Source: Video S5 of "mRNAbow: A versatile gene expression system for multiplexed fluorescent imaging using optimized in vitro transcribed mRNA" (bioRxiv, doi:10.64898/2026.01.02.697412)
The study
The authors make capped, chemically modified mRNAs in a test tube, deliver them into cultured cells, tissue slices and embryos, and test how well the encoded fluorescent proteins and sensors are expressed and behave.

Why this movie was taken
It is part of a test of whether reporters made from transfected mRNA behave as expected in primary cells. Human skeletal muscle cells (grown from primary myoblasts in differentiation medium for about 7 days) were transfected with mRNA encoding EB3-mStayGold. EB3 binds the plus ends of microtubules and is used as a marker of microtubule growth. One live fluorescence channel is shown in a single panel, apparently in false colour (dark purple for dim, yellow-white for bright). Frames are 4.8 s apart according to the caption; the printed clock runs from 0.0 to 158.4 s in the frames supplied. Scale bar 15 µm. No drug or other treatment is mentioned.

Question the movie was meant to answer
Where is the EB3 signal in these muscle cells, and how, if at all, does it move over time?

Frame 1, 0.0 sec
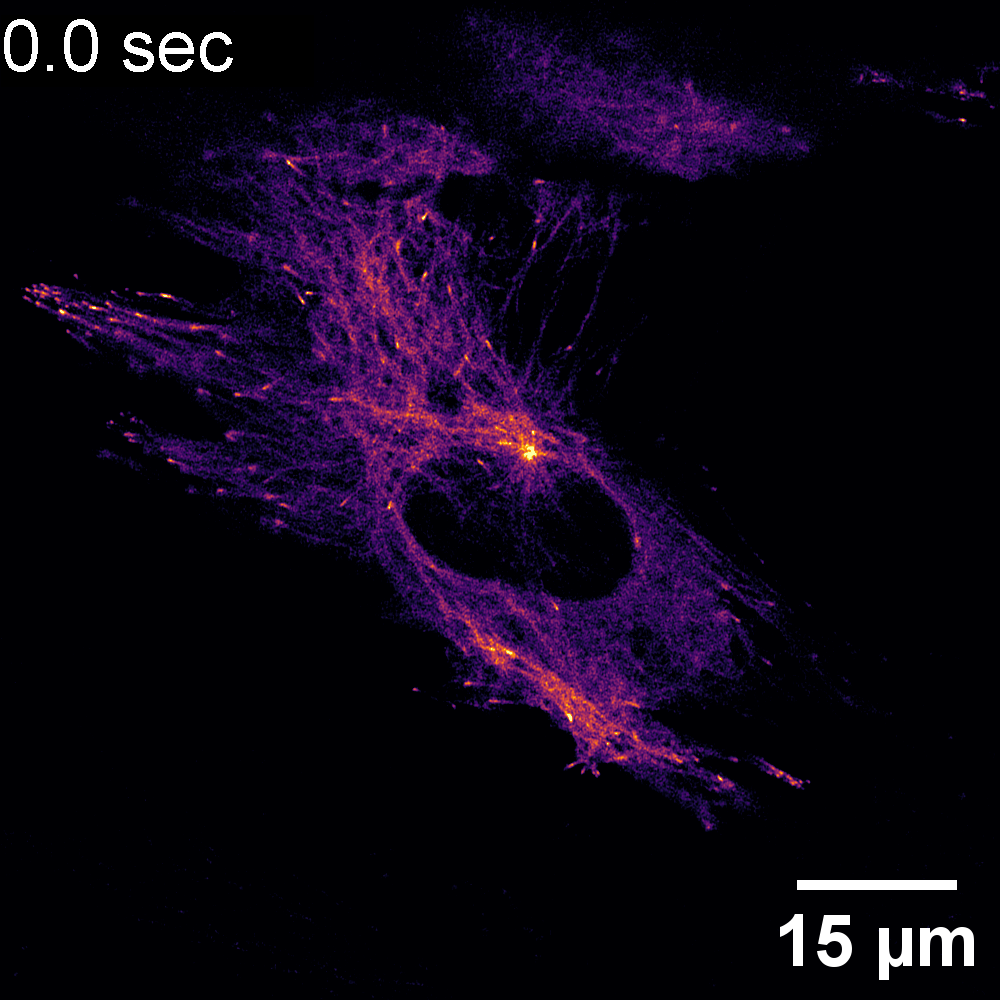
This muscle cell is translating the delivered mRNA into EB3-mStayGold, which marks its growing microtubules. EB proteins are known to recognise the GTP-like tubulin cap at a growing plus end and exchange there within seconds. Each comet is therefore a moving zone of binding rather than a carried particle, and it fades when growth stops. The test is whether the mRNA-made reporter shows this behaviour, with comets advancing along microtubule paths.

Already EB3 is concentrated in short streaks scattered through the cytoplasm and clustered in the tapered cell processes, as expected if many plus ends are growing there. Fainter filaments show that some EB3 also lies along the microtubule lattice, common when EB3 is abundant, while a cytosolic pool adds haze. The nucleus excludes the protein and appears as a large dark oval, crossed by a few fine filaments above or below it.

Microtubules radiate from an intense focus against the nucleus, probably the centrosome. In mature myotubes, nucleation usually shifts to the nuclear envelope, so this focus and the single evident nucleus suggest a mononucleated or incompletely differentiated cell, despite seven days in differentiation medium. A still frame cannot show direction or speed; the streaks' motion must establish growth.

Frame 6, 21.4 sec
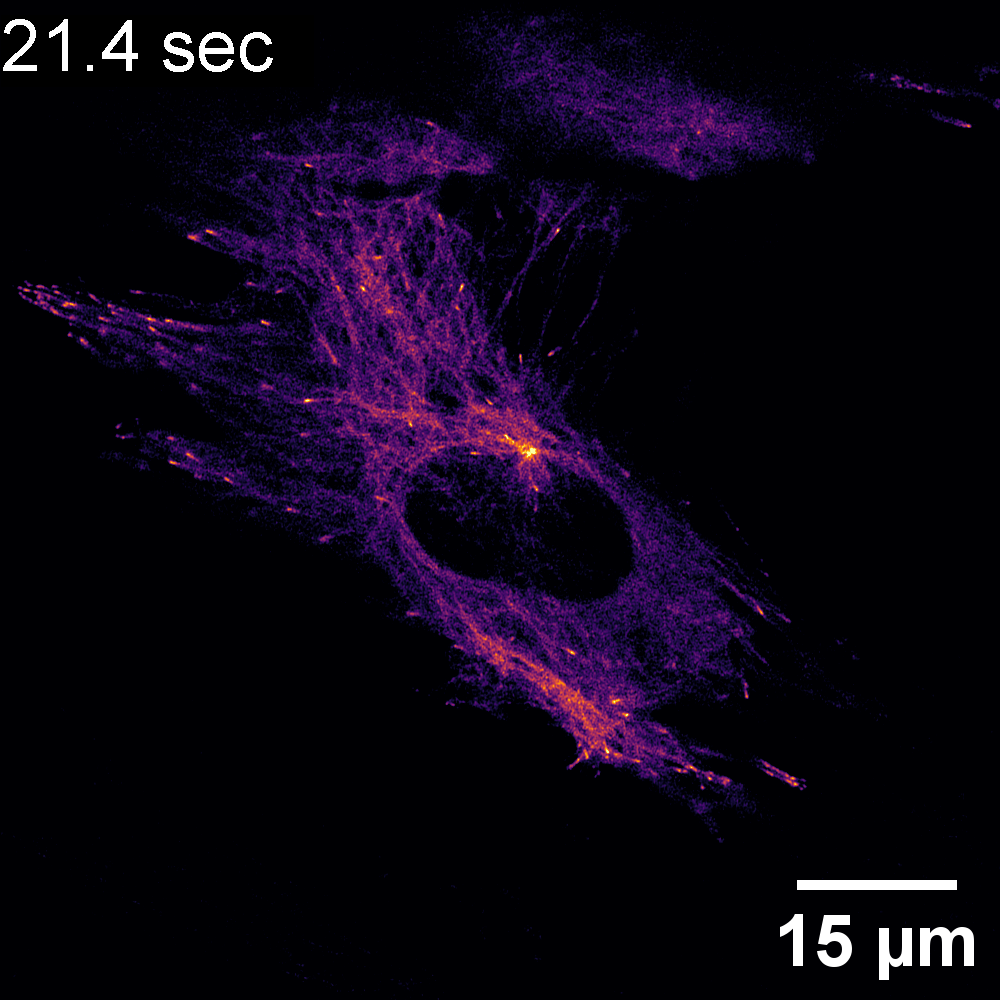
The cell is extending microtubules outward from the juxtanuclear focus, which answers the question the still frame left open. EB3 comets advance along the filament tracks: one runs several micrometres toward the edge in a tapered process beside the upper lamella, and another moves outward along the bundle leading away from the focus. Both cover roughly 0.3 µm/s, within the range reported for plus-end growth in other cultured cells, though matching comets across 4.3 s gaps is partly inference.

Elsewhere most streaks at 0 s are gone and others occupy new positions, while the fainter lattice keeps much the same layout. Tips are therefore starting and stopping growth over a largely persistent network. A lost comet could mean pause, catastrophe or leaving the focal plane.

The focus stays put and bright while comets radiate from it, strengthening its reading as a centrosomal organising centre. The process tips remain crowded with EB3, probably because new plus ends keep arriving.

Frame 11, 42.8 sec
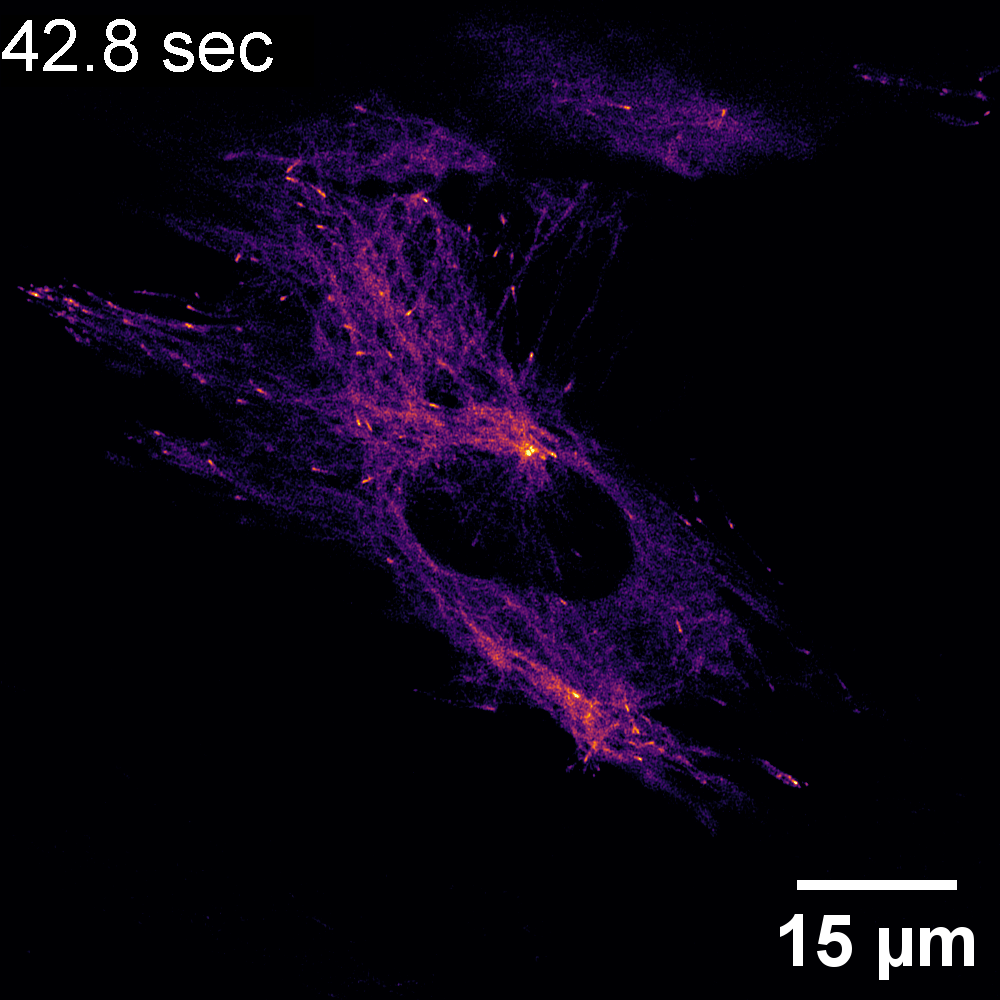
Microtubules keep growing outward, and this interval shows runs ending at the cell edge. In the short process beside the upper lamella, a tip carrying EB3 advances about 4–5 µm in 13 s, then fades near the margin and is gone by 42.8 s. Because EB3 needs the growth cap, the microtubule probably paused or began shrinking at the cortex, though leaving focus is possible. The larger process nearby stays crowded with EB3, so arrivals there still offset losses.

Fine streaks also travel from the juxtanuclear focus across the dark nucleus toward its far side, showing growth over or under the nucleus and adding to the case for a centrosomal aster. Not every track is radial: two comets meet at an angle near the upper lamella margin, so some plus ends probably turn along the edge or arise from non-centrosomal sites.

Comets also appear in the adjacent cell, so the reporter's tip tracking is not peculiar to one cell.

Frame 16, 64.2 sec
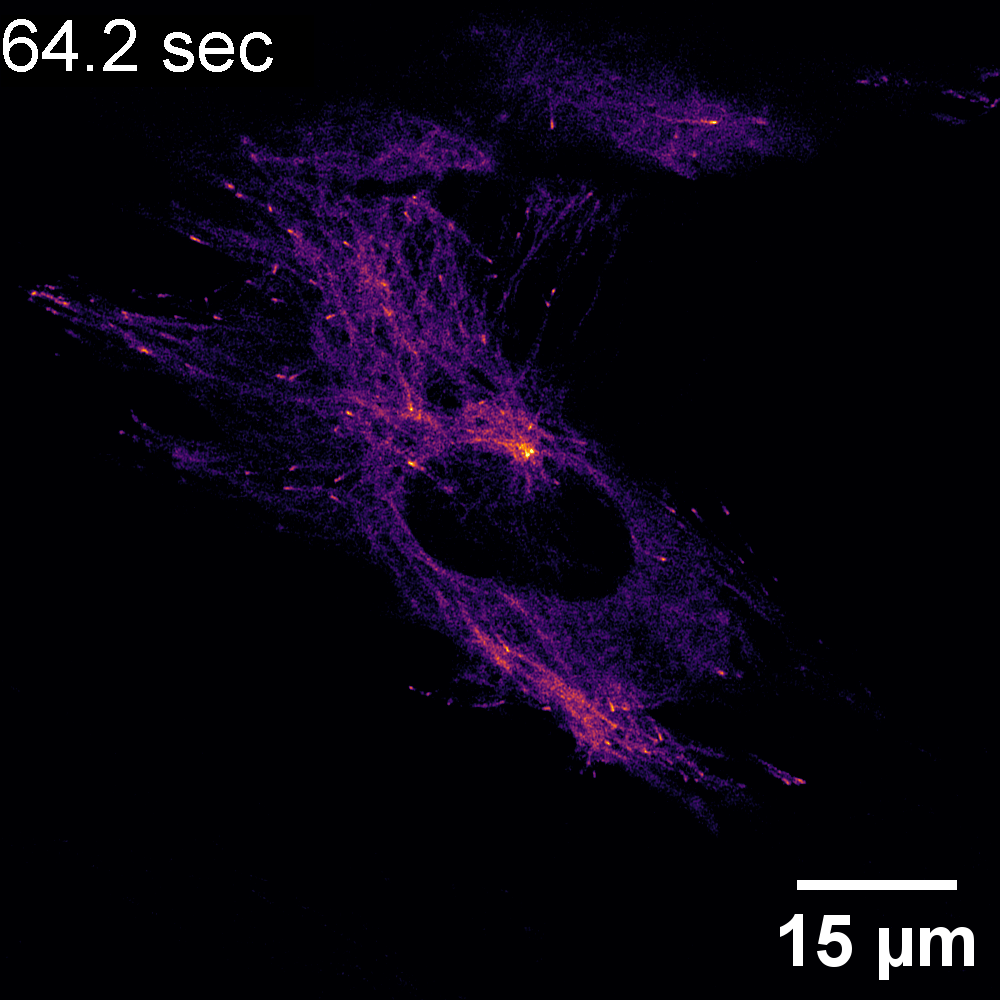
Microtubules are still growing, but not only outward. One EB3 comet starts near the top of the upper lamella and runs obliquely back along its side margin toward the nuclear region, covering about 8 µm in 21 s (roughly 0.4 µm/s). It is not alone: several other comets inside the lamella advance inward at about 0.3–0.4 µm/s, running among a similar number of outward ones. This strengthens the earlier suggestion that the centrosomal aster is not the only source of growth directions: these microtubules probably either reached the edge and bent back, or were nucleated or released away from the centrosome.

In the adjacent cell, a lone comet can be followed throughout, again covering about 8 µm at a similar average rate along a fairly straight path. Growth that long without losing EB3 suggests a cap kept renewed by tubulin addition, as expected of true tip tracking. Meanwhile the juxtanuclear focus, most of the lattice and the EB3-rich process tips persist, so growing tips turn over within an array that changes more slowly.

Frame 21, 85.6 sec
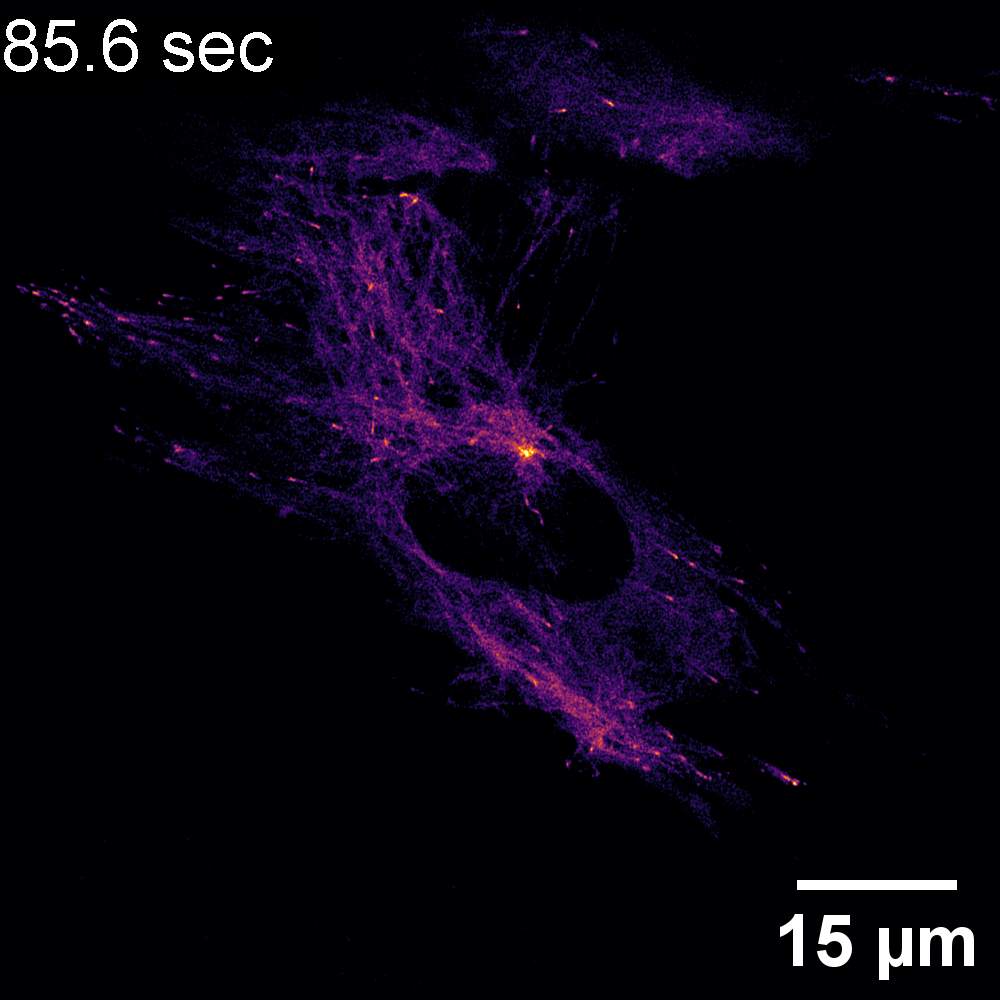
Microtubules keep growing, and one now bends around a corner of the cell. At the upper corner of the lamella, an EB3 comet climbs the side margin, slows to about 0.2 µm/s as it rounds the corner between 77.0 and 85.6 s, and ends up pointing along the lamella's far edge. The EB3 that seems to linger there is thus largely a moving tip, probably deflected by the cortex without losing its growth cap. At 85.6 s a second streak points into the same corner from the lamella's interior, so plus ends also arrive there in succession.

Elsewhere tips run straight. In a fine process beside the lamella, one comet advances outward about 4 µm in 13 s. In the narrow band of cytoplasm above the lamella, another covers a similar distance obliquely toward the outer edge, then is gone by 85.6 s. Both average roughly 0.3 µm/s. The lost comet probably means growth stopped at the margin, though leaving focus could look the same.

Streaks now cross the nucleus up to 6–7 µm from the still-bright focus on a bent path, suggesting microtubules deflecting around the nuclear surface.

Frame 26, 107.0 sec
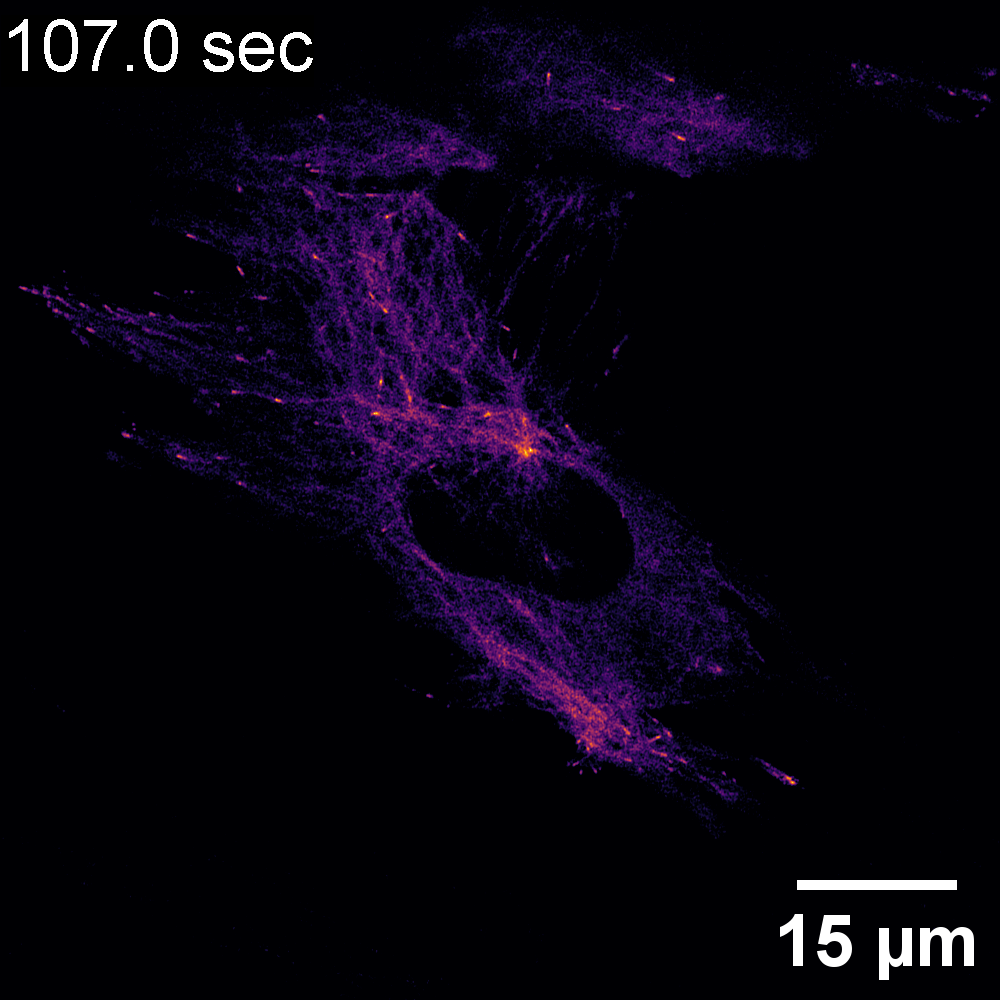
Microtubules now grow along the cell edge. The EB3 comet that rounded the lamella's upper corner keeps running along the far edge, covering about 6 µm in 21 s (0.3 µm/s), with another just ahead of it and further streaks following near the corner. They leave a filament parallel to the margin. The corner is therefore a place where tips turn and pass through rather than a fixed EB3 cluster, and reaching the cortex does not always end growth.

On the flank beyond the nucleus, away from the upper lamella, several bright comets at 85.6 s thin out to very few by 107.0 s, though the faint lattice there remains. Fewer tips probably carry a growth cap there, either because microtubules that started together have reached the edge and stopped, or by chance; similarly low numbers occurred there at the start and near 26 s. The process tip beyond it stays rich in EB3, arguing against general loss of the reporter.

In the cytoplasmic band above the lamella, a comet runs outward about 2–3 µm over the last 9 s. A streak now lies over the nucleus about 10 µm from the focus, but cannot be linked securely to the earlier ones.

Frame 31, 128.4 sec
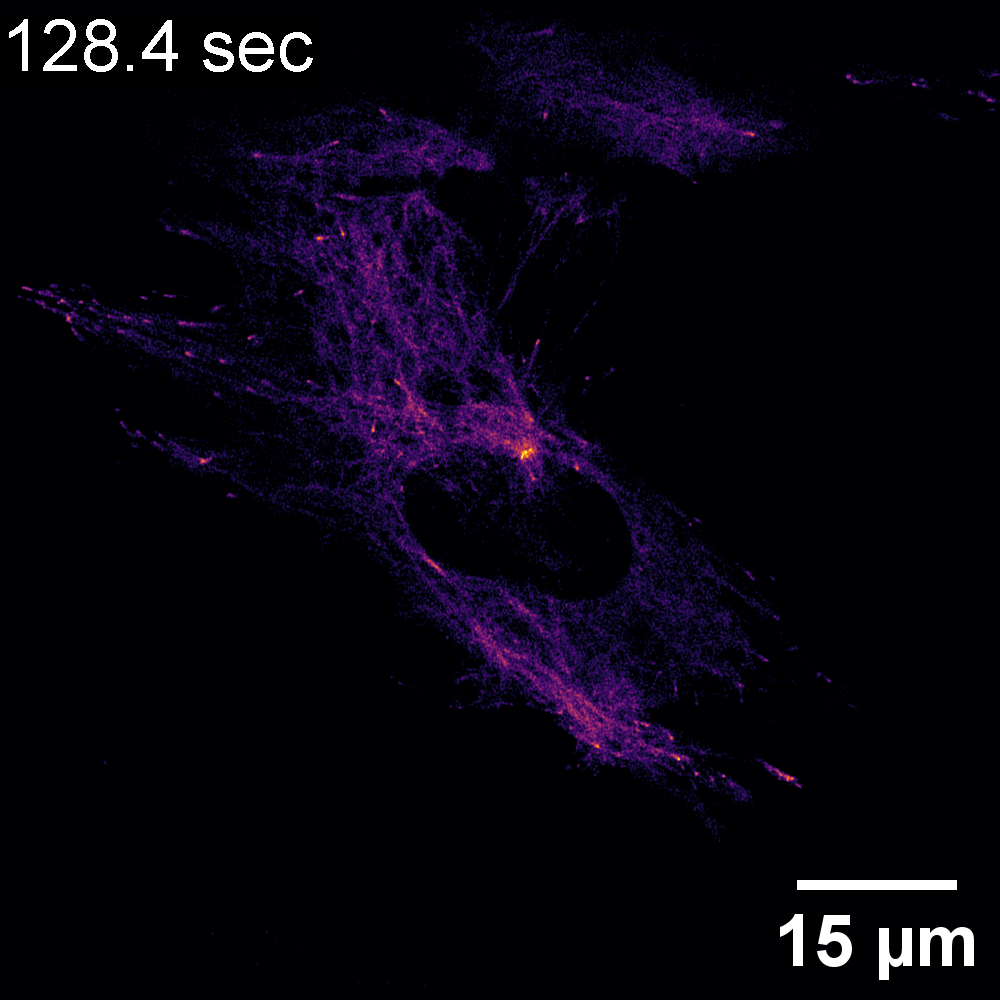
Microtubule growth has resumed on the flank beyond the nucleus. Several short EB3 streaks now line its outer margin, where few remained at 107.0 s. The earlier thinning was therefore temporary, more consistent with groups of tips starting and stopping at different times than with a lasting loss of growth there, although a focus change could still contribute.

The juxtanuclear focus still feeds the array. A comet just above it advances outward about 4 µm over the last 13 s, roughly 0.3–0.4 µm/s, so growth has not visibly slowed. In the cytoplasmic band above the lamella, two comets appear to move apart along its length between 124.1 and 128.4 s. Microtubules of opposite polarity probably share this band, adding to the evidence that the cell's array is not purely radial.

The streak over the nucleus is gone, while EB3 brightens along the opposite nuclear margin, probably marking a tip growing parallel to it.

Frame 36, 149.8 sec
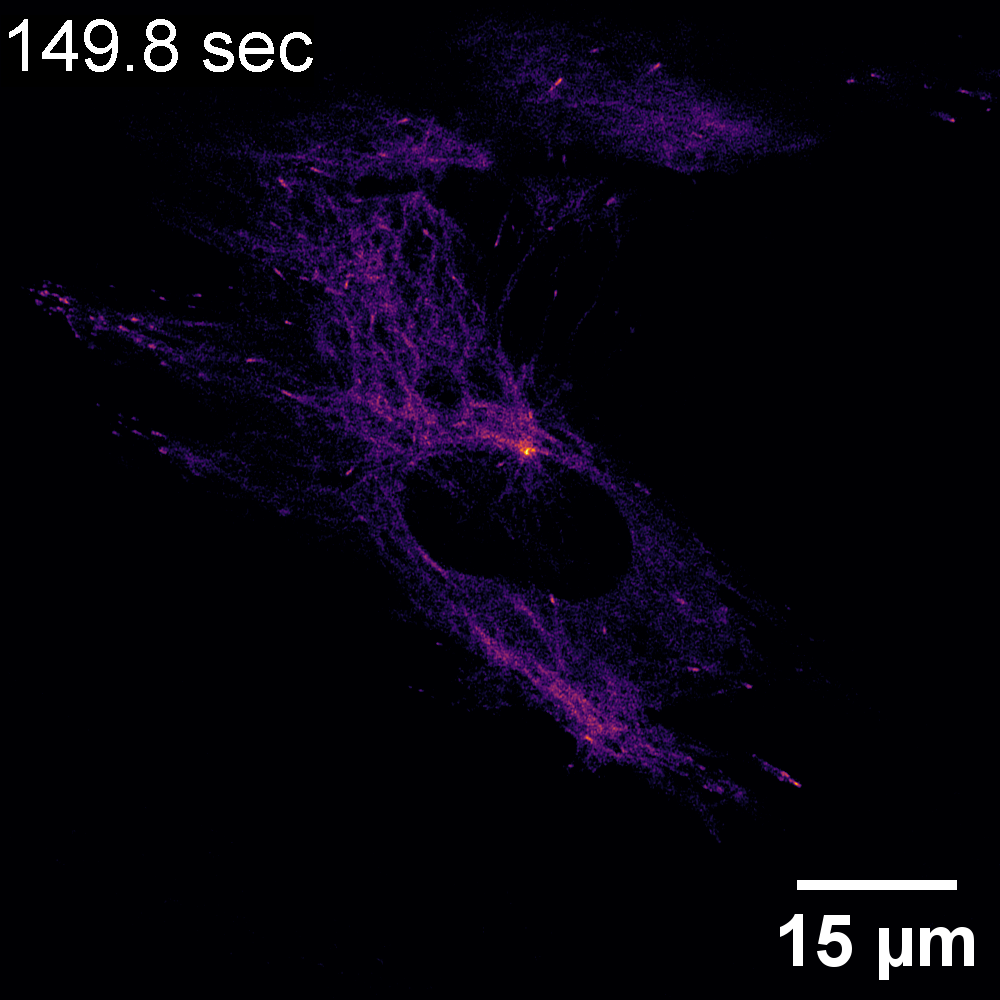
The cell is still extending microtubules both away from and toward the juxtanuclear focus, at an unchanged pace. Along the side margin of the upper lamella, one EB3 comet advances outward about 4 µm between 137.0 and 149.8 s, roughly 0.3 µm/s. In the fine extensions beside it, another runs inward toward the cell body at a similar rate over the same 13 s. Similar speeds in opposite directions fit growing tips on differently oriented microtubules and argue against EB3 being swept along by bulk flow.

Within the lamella, growth changes little in amount: bright comets stand out most at 145.5 s, but once the overall dimming is allowed for, about as many are present at 149.8 s as at 141.2 s. Individual tips come and go while the population of growing ends is roughly maintained, as expected if tips switch independently between growth and pause or shrinkage.

The EB3 streak beside the nucleus seems to advance about 2 µm along its margin by 132.7 s, then fades, leaving a faint filament. This supports the earlier reading of a tip growing there. The bright focus and EB3-rich process tips persist.

